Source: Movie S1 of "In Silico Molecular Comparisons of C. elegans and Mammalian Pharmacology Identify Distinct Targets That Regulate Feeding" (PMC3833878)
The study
The authors take small molecules from an earlier C. elegans Nile Red screen, predict their mammalian targets by chemical similarity, test these in vitro, and ask whether the compounds alter feeding in worms. Feeding is measured as the rate of pharyngeal pumping, the contractions of the muscular pharynx that draw bacteria into the intestine.

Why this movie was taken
The standard assay counts contractions of the posterior bulb of the pharynx by eye for only 10 s, so longer recordings were made to check it. One animal treated with 10 µM F15 is filmed (wild-type presumably; not stated in the caption). Animals were grown with compound for 3 days from first larval stage, to adulthood, on E. coli OP-50. Single panel, bright-field, greyscale, no fluorescent marker. Stated 120× magnification and 20 images per second; the file has 1200 frames but only about 400 distinct ones, so fast movements may be undersampled. The printed clock runs from 0 to about 62.8 s. No scale bar. The vehicle control (0.1% DMSO) is a separate movie.

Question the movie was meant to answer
How does the pharynx of an F15-treated worm pump over about one minute, in rate and in regularity?

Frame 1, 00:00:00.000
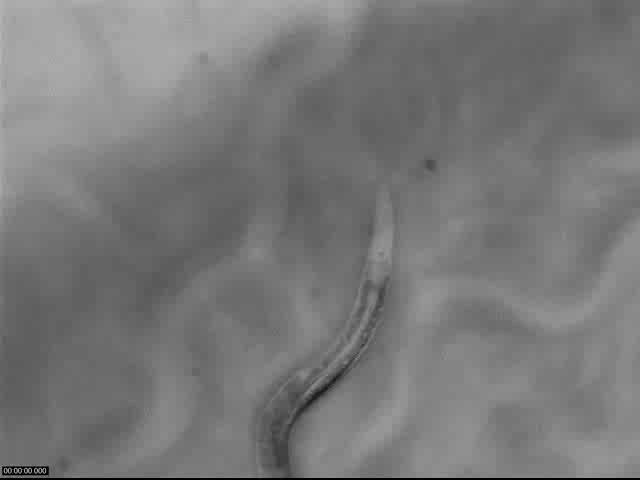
The animal is a *C. elegans* adult lying on a bacterial lawn, and the organ under test is its pharynx, a muscular tube that fills the pale, tapered head. Radial muscle contraction opens the lumen and draws in bacteria suspended in liquid; relaxation expels the liquid and keeps the cells. The terminal (posterior) bulb holds the grinder, cuticular plates that crush bacteria before they pass into the intestine. The muscle is myogenic, but in other work the MC neurons drive fast pumping through acetylcholine, M3 shortens each contraction with glutamate, and serotonin signals food; well-fed adults typically pump about 200–300 times a minute. F15 could therefore act on muscle, on these neurons or on food signalling, and a minute's record tests whether rate and rhythm hold steady.

Here the small dark spot near the back of the clear head is probably the grinder, just ahead of the dark, granular intestine, whose granules and contents block the light. The body is held in a smooth bend, as in normal crawling posture, and sinuous tracks through the lawn suggest that worms have moved freely here. One still cannot show whether the bulb is contracting, so pumping rate and regularity remain unknown.

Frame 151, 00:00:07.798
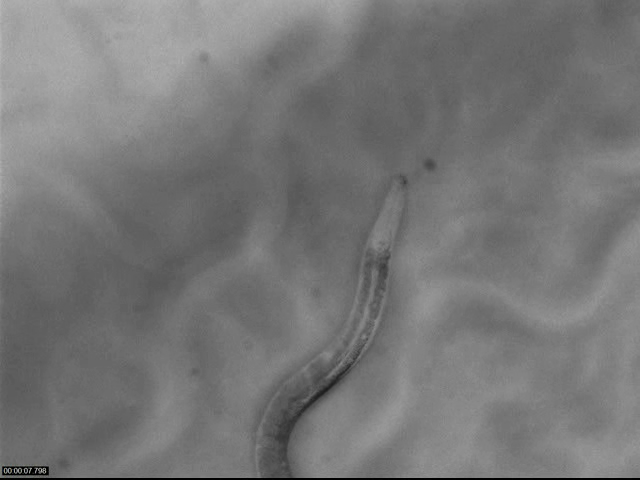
The worm backs up briefly, then resumes forward crawling with its head swinging from side to side. Over the first 2.6 s the nose withdraws along the body's own path by about half the length of the clear head. By 3.9 s it is advancing again, and it ends slightly beyond its starting point. The nose bends one way at about 5.2 s, the other at 6.4 s, and back by about 7 s, so body-wall and head muscles remain coordinated after three days in F15.

In other work, AVA command neurons drive backing through A-type motor neurons, AVB promotes forward movement through B-type neurons, and RMD and SMD neurons bend the head. Short reversals are also common in untreated worms on food, so this one is no evidence of a drug effect.

The pharynx is pumping. Followed with the head, the grinder alternates between a small, dark spot and a broader, paler mark, while the gut just behind it shows no such beat. Between about 4.5 and 7.5 s it cycles roughly 4.5 times a second, near 270 per minute, which is within the usual range for an adult feeding on bacteria (PMC11427329). That is close to the fastest beat that images 0.1 s apart can report, so the rate is approximate.

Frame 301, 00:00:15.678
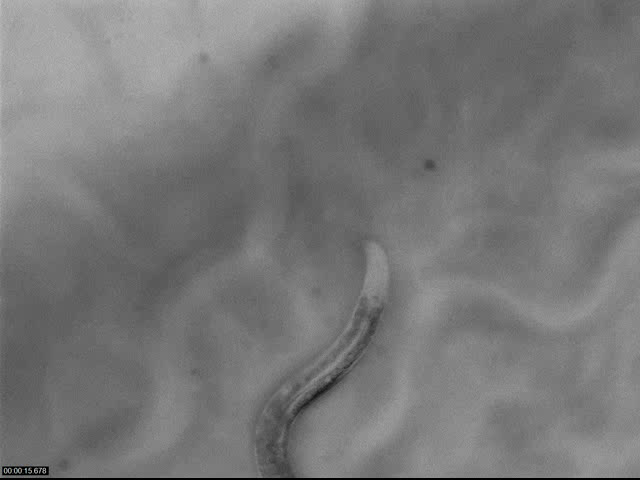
The worm stays in one patch of lawn, switching between short backward and forward movements while its head searches from side to side. It bends its nose one way at about 9.2 s, then backs along its own path by roughly two-thirds of the clear head's length between 9.5 and 11.2 s. It edges forward, swings its nose the other way by 13.0 s and barely moves until 14.4 s. A second, quick reversal of nearly half a clear-head length is over by about 15.1 s, and the worm is edging forward again by 15.7 s.

This resembles dwelling, the low-travel state that serotonin favours and PDF neuropeptide opposes in other work, and here the animal is feeding while it does it. From 7.8 to about 12 s the grinder keeps cycling at roughly 4.1 per second, about 250 per minute, a little slower than before. The beat runs through the first reversal, so the motor programme for backing does not switch pumping off. Nothing here separates F15 from normal behaviour.

The grinder is seen at the back of the head at 13.0 and 14.4 s, but no clear beat can be read between about 12 and 15 s, which is a limit of visibility rather than evidence of a pause. Behind it, a pale line between the dark intestinal cells is probably the gut lumen, where swallowed bacteria would go.

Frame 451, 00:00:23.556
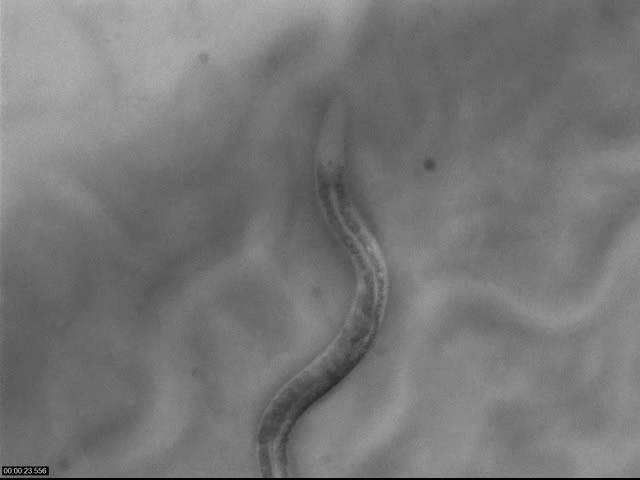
The worm moves forward by roughly one and a half clear-head lengths, quickly at first and then almost stalling. About three-quarters of the advance comes by 19.7 s; between 20.9 and 23.6 s it only creeps forward. The nose bends to one side at 16.9 s and slightly back by 20.9 s, while the body follows through a curve that stays nearly fixed on the lawn. The bending wave therefore passes tailward with little slipping, probably as B-type motor neurons relay each bend to the muscle behind. This sustained advance weakens the dwelling reading, although the slowdown still fits feeding on food.

At 16.9 s a pale, rounded area with a dark centre at the back of the head is the terminal bulb and grinder. The pale line now runs from just behind it between the intestinal cells, supporting its reading as gut lumen. During the slow spell the head has little contrast with the lawn, yet between about 19.5 and 22.5 s the grinder still cycles near 4.0 times a second, about 240 per minute. The pharynx therefore goes on pumping whether the body travels or stalls; during the fastest part of the advance the beat is too faint to follow.

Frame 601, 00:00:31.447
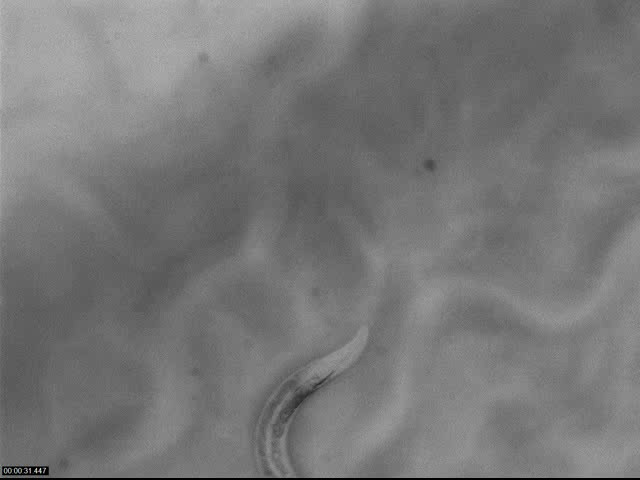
The worm makes a long reversal, withdrawing by nearly three clear-head lengths and more than cancelling its last advance. It backs quickly until 24.9 s, almost stops between about 25.7 and 27.1 s, then retreats faster through 31.4 s. The head slides through the bends the body had occupied, so the wave now runs headward, probably with A-type motor neurons driven by AVA. Little independent nose swinging is visible; in other work, tyramine from RIM suppresses head movements during touch-evoked reversals, though no trigger is visible here. Long reversals often precede a change of heading, but no turn occurs yet.

The pharynx does not stop for this reversal. Between about 27 and 30 s, while the worm is retreating at full speed, the grinder cycles about 3.8 times a second, near 230 per minute, and the beat is among the clearest so far. In other work a tap to the animal lowers the pump rate (PMC10973875); no such halt accompanies this backing, which fits a spontaneous reversal better than a strong touch response. The rate is lower than the 4.5 per second of the first seconds, a drift that could be ordinary variation.

The pale line stays continuous between the anterior intestinal cells, again fitting gut lumen.

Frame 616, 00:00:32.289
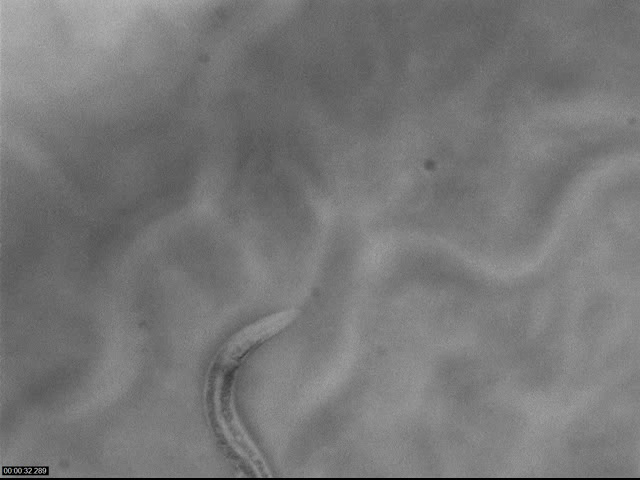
The worm is still backing, at a steady pace: measured against the lawn tracks, the head withdraws by roughly a third of a clear-head length. The much larger sideways jump by 32.3 s is the plate being moved, since the tracks shift with the animal.

The nose tip, bent away from the body's curve at 31.4 s, straightens over the next half second as the head is drawn toward the curve, while the body's bend stays almost fixed on the lawn. This supports a continuing headward wave, probably still driven by A-type motor neurons, with no turn yet.

The pale line, probably gut lumen, can now be followed farther back between the intestinal cells. The dark marks of the terminal bulb change from image to image, as they did while the grinder was beating earlier in this reversal. Three-quarters of a second holds only about three pumps at that rate, and the plate moves at the end, so this short spell gives no rate of its own. It also gives no sign that F15 has stopped feeding.

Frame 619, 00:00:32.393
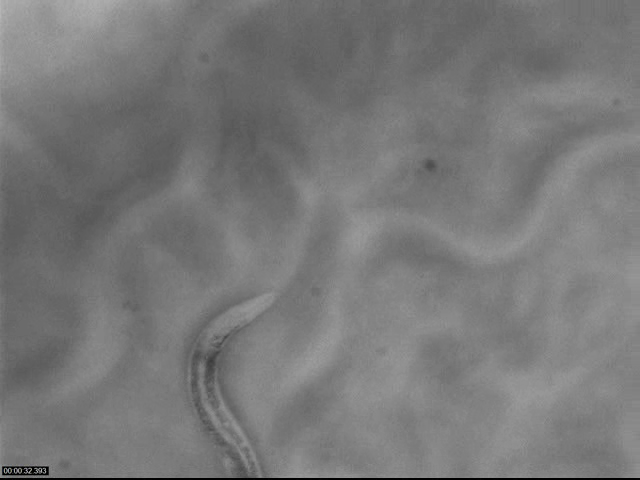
The worm itself changes little in this tenth of a second, apart from a possible slight continuation of its reversal. Nearly all of the head's displacement is shared by the lawn tracks, so the plate is still being moved. Relative to those tracks, the nose withdraws by less than a tenth of the clear head's length, close to the limit of measurement, and the body keeps its bend. This fits a reversal that is slowing or continuing gently, with no turn yet.

At the back of the head, the dark marks near the probable terminal bulb look different: the pale patch between them is less distinct, and they lie closer together on the inner side of the bend. A grinder movement could do this within one pump cycle, but so could plate motion, focus or neighbouring gut granules. One such difference cannot be counted as a contraction, so F15's effect on pumping rate and rhythm remains open.

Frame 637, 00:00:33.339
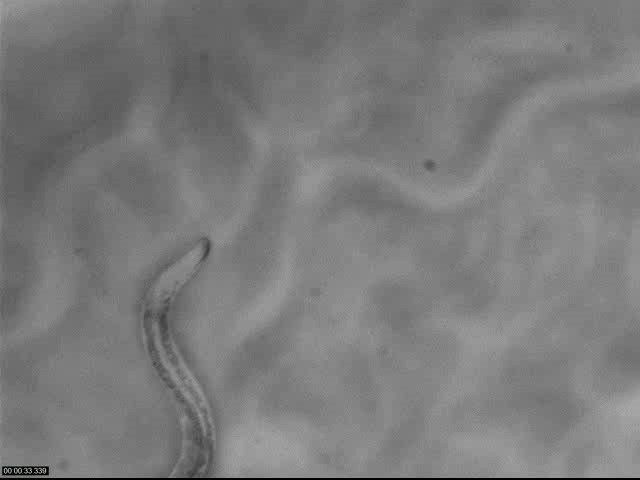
The reversal comes to an end and the head begins searching again. Measured against the lawn tracks, the back of the head withdraws by about another tenth of a clear-head length until about 32.7 s and then stays in place, as does the front of the gut. The nose swings toward the outside of the head's bend by 32.9 s, back inward by 33.1 s, and partly outward again by 33.3 s. The large displacement in the last step is mostly the plate being moved again, since the tracks shift too.

Such quick nose movements resemble foraging, which in other work involves RMD motor neurons and head sensory neurons such as IL1 and OLQ. Head-muscle suppression during backing, if present, has probably lifted, but no change of heading has followed.

The tip gains a dark rim from 32.9 s while the lawn looks unchanged, so the nose has probably tilted or lifted, altering how its cuticle bends light. Nose movement is not pharyngeal pumping, and with the bulb faint and the plate moving, this second adds little to the grinder rhythm already seen.

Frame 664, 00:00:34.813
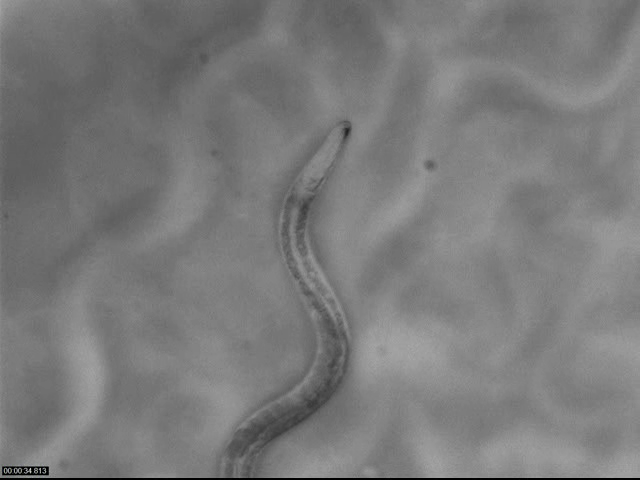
The worm has stopped backing and is probing with its head while edging forward. Measured against the lawn tracks, the nose ends ahead by roughly a quarter of the clear head's length, most of it true advance, because the back of the head moves forward by nearly as much while the body's bends barely shift on the lawn; the large displacement is the plate being moved again. The nose curls outward by 33.5 s, holds until 33.8 s, straightens by 34.1 s, and tips slightly inward by 34.8 s. Head motor neurons such as RMD and SMD probably drive this, with modest forward drive reaching the body wall. The dark rim vanishes with the outward curl and returns as a dark tip at 34.8 s, supporting nose tilt.

From 34.3 s, curved dark marks at the back of the head, the terminal bulb and grinder, become clearer and change form. Grinder movement would look like this, but the plate is moved in most of the images after 34.3 s, so no beat can be separated from that motion here.

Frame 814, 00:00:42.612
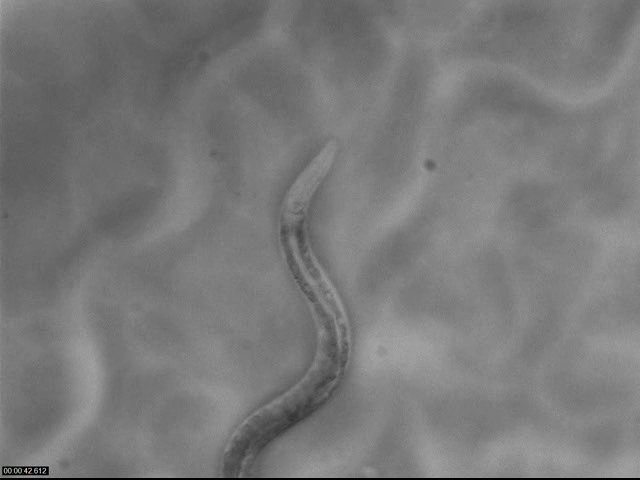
The worm settles into a slow, nearly stationary forward phase, and in this quiet spell its pharynx can be seen pumping steadily. The grinder, a dark centre in the pale terminal bulb just ahead of the gut lumen, alternates between a small, dark spot and a broader, paler mark, while the gut granules just behind show no such beat. It cycles about 3.9 times a second, near 230 per minute, or roughly 30 pumps in the interval. From 35.7 to 41.4 s the beat strays by less than about a sixth of a cycle from a constant rhythm over some 22 cycles, with no pause or dropped pump. Radial contraction and relaxation of the bulb muscle probably make each cycle, though images 0.1 s apart cannot time the two phases.

The lawn stays fixed, so the movement is the animal's own. The bulb advances by only about a tenth of a clear-head length by 36.1 s and by another fifth by 41.3 s. Meanwhile the head straightens, then bends toward the inside of the neck's curve by 38.7 s and holds there, without disturbing the pump rhythm. At about 41.5 s the worm starts to back up, and by 42.6 s it has retreated about two-thirds of a clear-head length, more than cancelling the advance, probably as AVA drive again outweighs AVB.

The combination of little travel and steady pumping revives the dwelling reading. Whether F15 shapes this rhythm needs the vehicle control.

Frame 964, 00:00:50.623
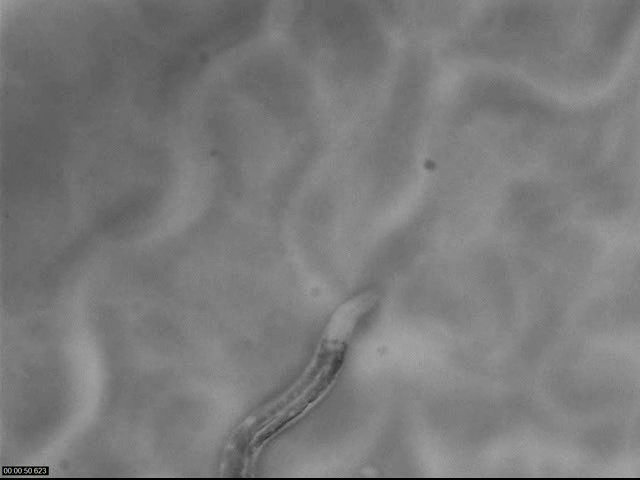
The reversal that began before 42.6 s becomes a long one, and it ends with the head pointing in a new direction. Against a fixed lawn, the back of the head withdraws by roughly two clear-head lengths. It slows between about 44 and 45 s, moves fastest between 46.6 and 47.9 s, and stops by about 49.2 s. The head slides back through the body's old curves and leaves an empty groove, so the headward wave probably again comes from A-type motor neurons under AVA. By 50.6 s the head has edged forward and its nose has swung away from that groove, the first sign here of reorientation after backing. Head motor neurons such as SMD probably bias this bend, but the body has not yet followed. The darkened tip again fits nose tilt.

The pharynx again pumps through the retreat. Until about 46 s the grinder keeps the rhythm of the preceding quiet spell, near 3.8 to 3.9 cycles a second, although the body has switched from creeping forward to backing. During the fastest backing and the first bend of the turn the bulb becomes obscure, so a pause there can be neither shown nor excluded.

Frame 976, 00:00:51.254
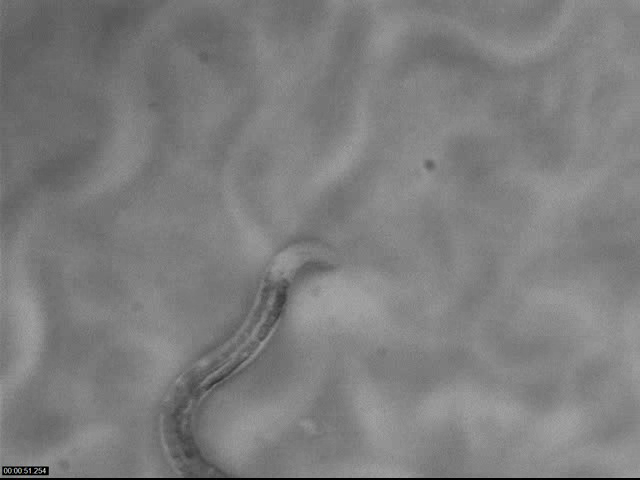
The worm is deepening its post-reversal turn while forward crawling resumes. The head muscles bend the nose steadily toward the same side as at 50.6 s. The nose goes from pointing obliquely ahead to lying roughly crosswise to the neck by 51.25 s, without swinging back. This sustained curl fits steering better than the brief foraging flicks seen earlier, and it strengthens the reorientation reading. SMD motor neurons probably maintain the bend. In other work, RIV neurons add ventral bias to such turns, but ventral cannot be identified here.

The plate is moved in the last step. Measured against the lawn tracks, the back of the head still advances by about a quarter of a clear-head length, while the body keeps its old curves. Whether the head's bend will spread tailward or fold into an omega turn is not yet decided.

The front of the intestine and its pale lumen stay traceable, but the probable grinder does not, so these moments give no pump count and F15's effect remains open.

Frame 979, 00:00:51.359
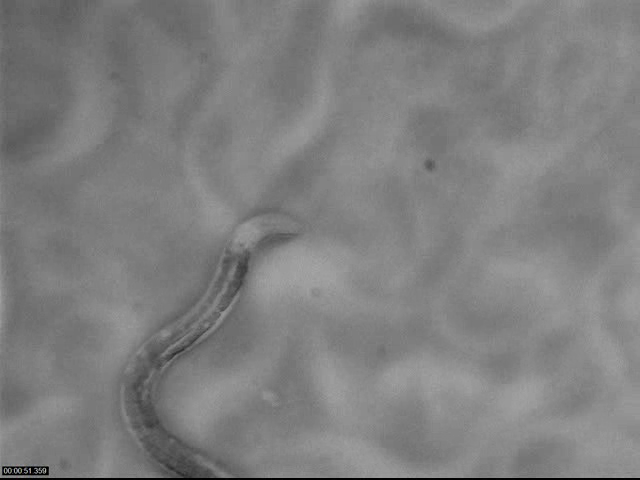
The worm holds its post-reversal turn, with almost no change in posture over this tenth of a second. The head and body shift together with the lawn tracks, so the plate is still being moved. Measured against those tracks, the back of the head and the body's curves stay in place to within the limit of measurement. The nose remains roughly crosswise to the neck, so the head muscles on the inner side of the bend are probably still contracted under SMD drive. Neither tailward spread of the bend nor an omega turn can be judged over so short a step.

The inner edge of the head and the pale gut lumen are sharper, probably from less motion blur. A small dark speck now shows at the back of the clear head, where the grinder should lie, but it could be a neighbouring gut granule. Its appearance in one view is not a contraction, and a tenth of a second is less than half a pump cycle at the rates seen earlier, so this step says nothing about whether pumping continues through the turn.

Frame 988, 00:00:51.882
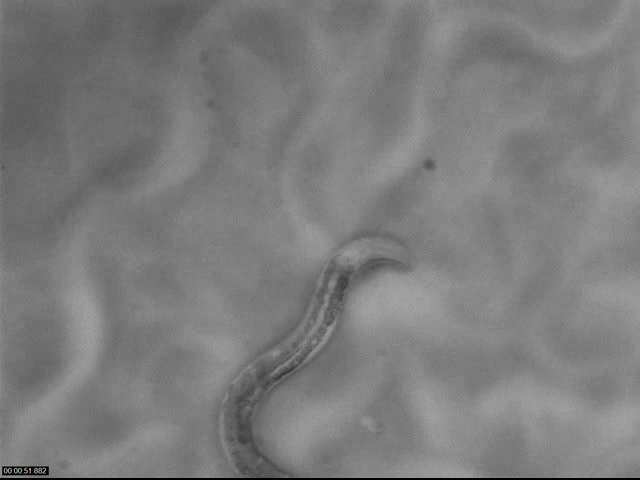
The worm edges forward again and, after a brief easing, tightens its post-reversal turn. Measured against the lawn tracks, the back of the head advances by only about a tenth of a clear-head length, and the body's old curves stay almost fixed. The nose first reaches ahead and straightens slightly until about 51.7 s, then curls inward, so that by 51.9 s the head forms a smooth hook. The large displacement after 51.7 s is the plate being moved.

The small easing suggests that head-muscle drive, probably from SMD and RMD, fluctuates rather than holding one fixed contraction. The bend remains mostly in the head, so this is still steering rather than an omega turn, and it has not clearly spread tailward.

At about 51.8 s a dark spot lies within the pale area at the back of the head, supporting the grinder reading, but it is indistinct before and after. Plate motion and focus could do that, so no pump can be counted and F15's effect remains open.

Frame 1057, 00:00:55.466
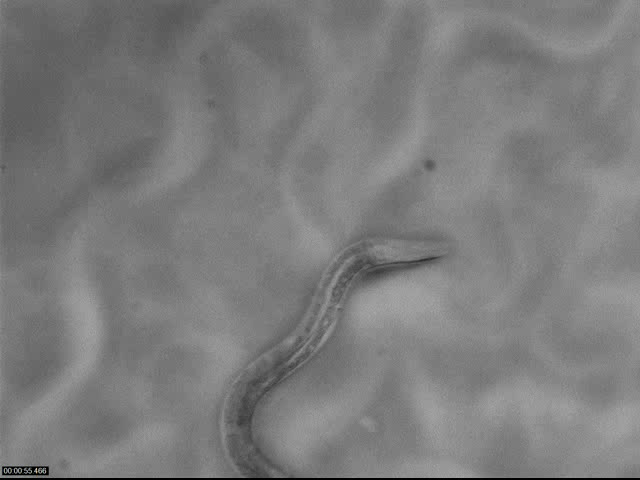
The worm carries on its reorientation as a shallow steering turn: the bend is passing from head to neck, and no omega turn forms. The lawn is fixed, so the movement is the animal's own. The nose uncurls by 52.4 s, curls inward again with a darkened tip at 53.0 s, then straightens by 53.7 s and stays extended. This repeated curling supports fluctuating head-muscle drive, probably from SMD and RMD. Meanwhile the back of the head advances by roughly a third of a clear-head length, mostly before about 54 s, then nearly stalls. The front of the intestine now enters the curve that the head formed, as expected if B-type motor neurons are relaying the bend tailward.

From 53.7 s, faint marks lie in the pale area at the back of the head, where the terminal bulb should be. They vary from image to image, but too faintly for a beat to stand out while the head is bending and tilted, so pumping during this turn is neither shown nor excluded.

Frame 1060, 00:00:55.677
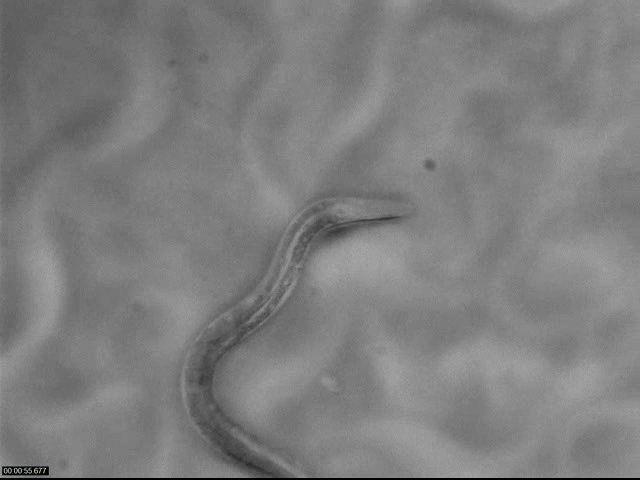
The worm pauses in its new heading, with the head extended and no further steering. Measured against the lawn tracks, the nose, the back of the head and the body's curves all stay in place to within the limit of measurement. The large shift after 55.57 s is the plate being moved. This extends the stall that began at about 54.8 s, so head and body-wall muscles are probably holding their bends with little forward drive from AVB and B-type motor neurons.

Between 55.47 and 55.57 s, while both lawn and head are still, dark marks in the pale area at the back of the head become more distinct; they blur again as the plate moves. With head and plate motion excluded for that first step, grinder movement within one pump cycle is the likeliest cause, since the grinder has changed between such forms each time its beat could be followed. A slight focus change or image noise could look alike, and one change gives no rate.

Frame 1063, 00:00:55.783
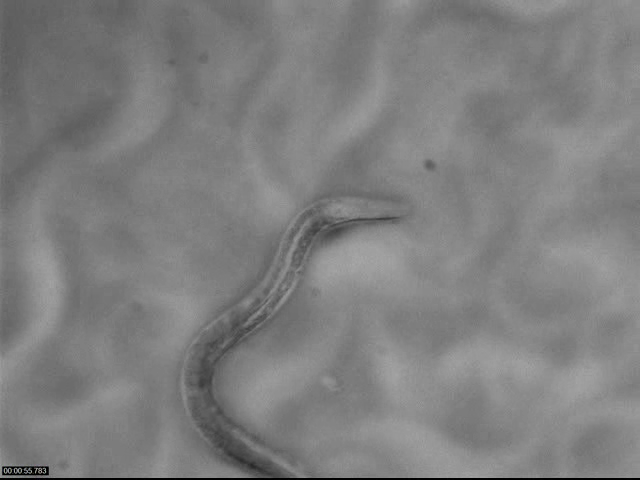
The worm ends its pause with a slight backward slip, which may be the start of another reversal. The lawn marks are fixed again, while the nose and the pale patch at the back of the head withdraw by less than a tenth of the clear head's length. Granules along the anterior gut slide tailward by a similar amount within nearly unchanged body curves, so this is more than a head-muscle twitch. Drive has probably begun to shift from B-type to A-type motor neurons, but one such step cannot show whether the backing will continue.

In the pale area where the terminal bulb should be, the dark marks fade although the gut lumen and its granules just behind remain sharp. Plate motion and general blur therefore explain this fading poorly. Grinder movement is possible, but so is a slight tilt or local focus change as the head slides. No complete pump cycle can be followed, so F15's effect on rate and rhythm remains open.

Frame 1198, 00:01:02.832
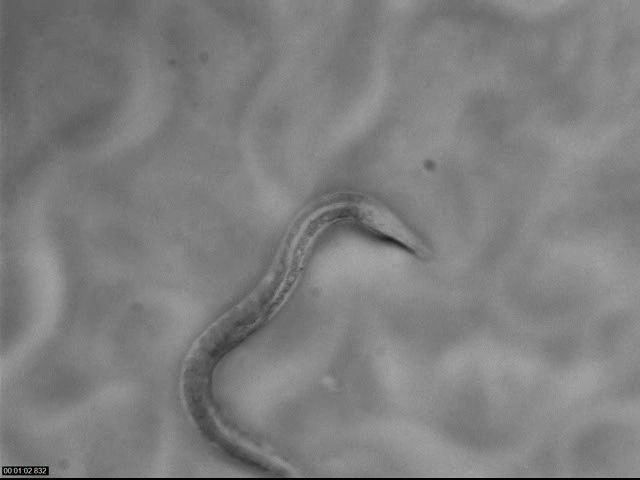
The slight backward slip was indeed the start of a short reversal, and the worm then crawls forward and resumes its turn. Against a fixed lawn, the back of the head withdraws by roughly a quarter of a clear-head length, most of it by 56.3 s, and then stays nearly in place until about 59.5 s while the head straightens in line with the neck. It then advances by about six-tenths of a clear-head length by 61.7 s and almost stalls. AVA drive therefore probably faded well before AVB took over near 59.5 s. The nose bends back to the earlier turning side by 60.5 s, hooks deeply at 61.7 s, then uncurls by 62.8 s, as the front of the intestine enters the bend.

The grinder is recognisable again just ahead of the gut during the near-still spell. From about 58 s it switches between a dark spot and a paler mark in nearly every other image, and from 58.5 s to the end it cycles roughly 4.3 times a second, near 260 per minute, though the beat is fainter than in the quiet spell around 38 s. So the F15-treated pharynx is still pumping at the end of the minute, at a rate within the usual adult range. Judging whether F15 shifts that rate needs the vehicle control and more animals.

